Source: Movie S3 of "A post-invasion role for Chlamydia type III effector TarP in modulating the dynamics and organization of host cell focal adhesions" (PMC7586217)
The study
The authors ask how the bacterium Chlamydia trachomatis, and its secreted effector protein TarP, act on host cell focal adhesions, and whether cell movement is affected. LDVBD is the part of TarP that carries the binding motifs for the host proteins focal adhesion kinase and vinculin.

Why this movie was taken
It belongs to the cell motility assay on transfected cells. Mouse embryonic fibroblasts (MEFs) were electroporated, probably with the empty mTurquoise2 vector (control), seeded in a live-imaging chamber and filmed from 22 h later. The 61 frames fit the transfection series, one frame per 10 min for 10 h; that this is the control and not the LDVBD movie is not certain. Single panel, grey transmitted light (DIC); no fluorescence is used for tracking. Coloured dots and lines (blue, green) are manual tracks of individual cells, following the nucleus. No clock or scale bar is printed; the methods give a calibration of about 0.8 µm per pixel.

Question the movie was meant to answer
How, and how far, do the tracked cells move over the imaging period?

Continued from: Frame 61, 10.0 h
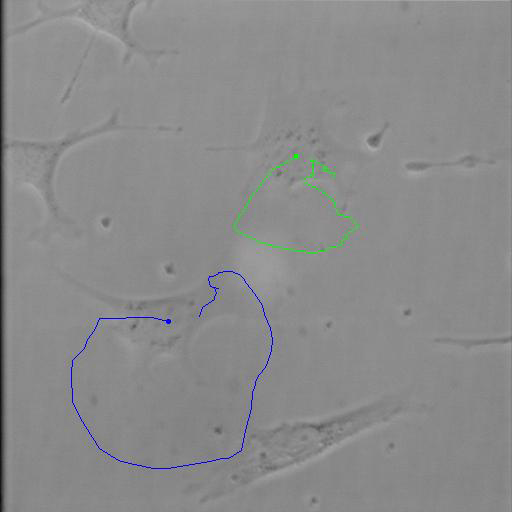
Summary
Each fibroblast moves by extending several adhering arms, probably by actin polymerisation. Myosin probably pulls the body toward the arms with the best grip, while older adhesions resist until they release. Until about 3.5 h the elongated cell reverses repeatedly and the polygonal cell polarises, then stalls. The elongated cell then makes a directed run (3.7-6.2 h), speeding up as its rear tethers fail at 5.8-6.2 h, loses its last tail thread by 6.8 h, and loops back by 10 h. The polygonal cell travels more slowly at first, runs fast around 8.2-8.5 h, reverses polarity after 8.7 h and returns near its start. An untracked neighbour rounds at 7.8 h, divides by 8.3 h, and its daughters re-spread and separate by about 9.8 h.

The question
The movie answers this for two cells. Both nuclei follow long, curved paths but end near their starts (0.0 and 10.0 h). The field itself drifts, mostly in the first 2 h, and the drawn tracks include this. With debris as reference, the elongated cell travels roughly 1.5 times as far as the polygonal cell; net displacement is about 8% of its path and about 12% for the polygonal cell. Runs are locally persistent, so these ratios reflect looping more than jitter. In the companion 10 h movie, probably the LDVBD cells, the two tracked nuclei cover only about one-eighth and one-third of the elongated cell's path, and neither strays from its start much more than half as far as the polygonal cell does here. That agrees with the supplement's statement that LDVBD inhibits motility, but two hand-tracked cells per movie cannot measure the effect, and neither movie shows expression or adhesions. In other work a TarP vinculin-binding peptide competes with talin for vinculin (PMC6001692); whether this explains the stalling is not tested here. Absolute distances are unsafe because the displayed frames may have been rescaled.

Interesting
1. Both tracked cells move faster after 3.5 h than before, on average about fourfold for the elongated cell and nearly threefold for the polygonal cell, which gains most of it after 7.7 h. This could mean delayed recovery from electroporation, chamber warming or loosening adhesions. Early field drift would fit a chamber still settling, but it ends before the speed-up. I am confident of the change but not of its cause. Unelectroporated cells, temperature logging and paxillin imaging would help separate these.

2. Retracting cells leave pieces that persist for hours: the elongated cell's old tail gathers into a knob that detaches by 6.2 h, a second stub compacts by 7.0 h, and both remain at 10.0 h. Elsewhere, integrin-rich migrasomes stay stuck where retraction fibres form them (PMC5674152), so these may be related, but DIC cannot tell. The dense body beside the polygonal cell is already fixed to the substrate at the start and may be an older fragment or a foreign particle. Membrane dye, vinculin and tetraspanin-4 imaging would test this, and whether LDVBD changes the residue.

3. Both main loops turn clockwise as displayed, but a cell in the companion mock-infected movie makes a similar loop the other way. A general chiral bias is therefore unlikely on this evidence, and chance or local cues suffice. Looping itself may be common in these fibroblasts; turning should be scored in many isolated cells.

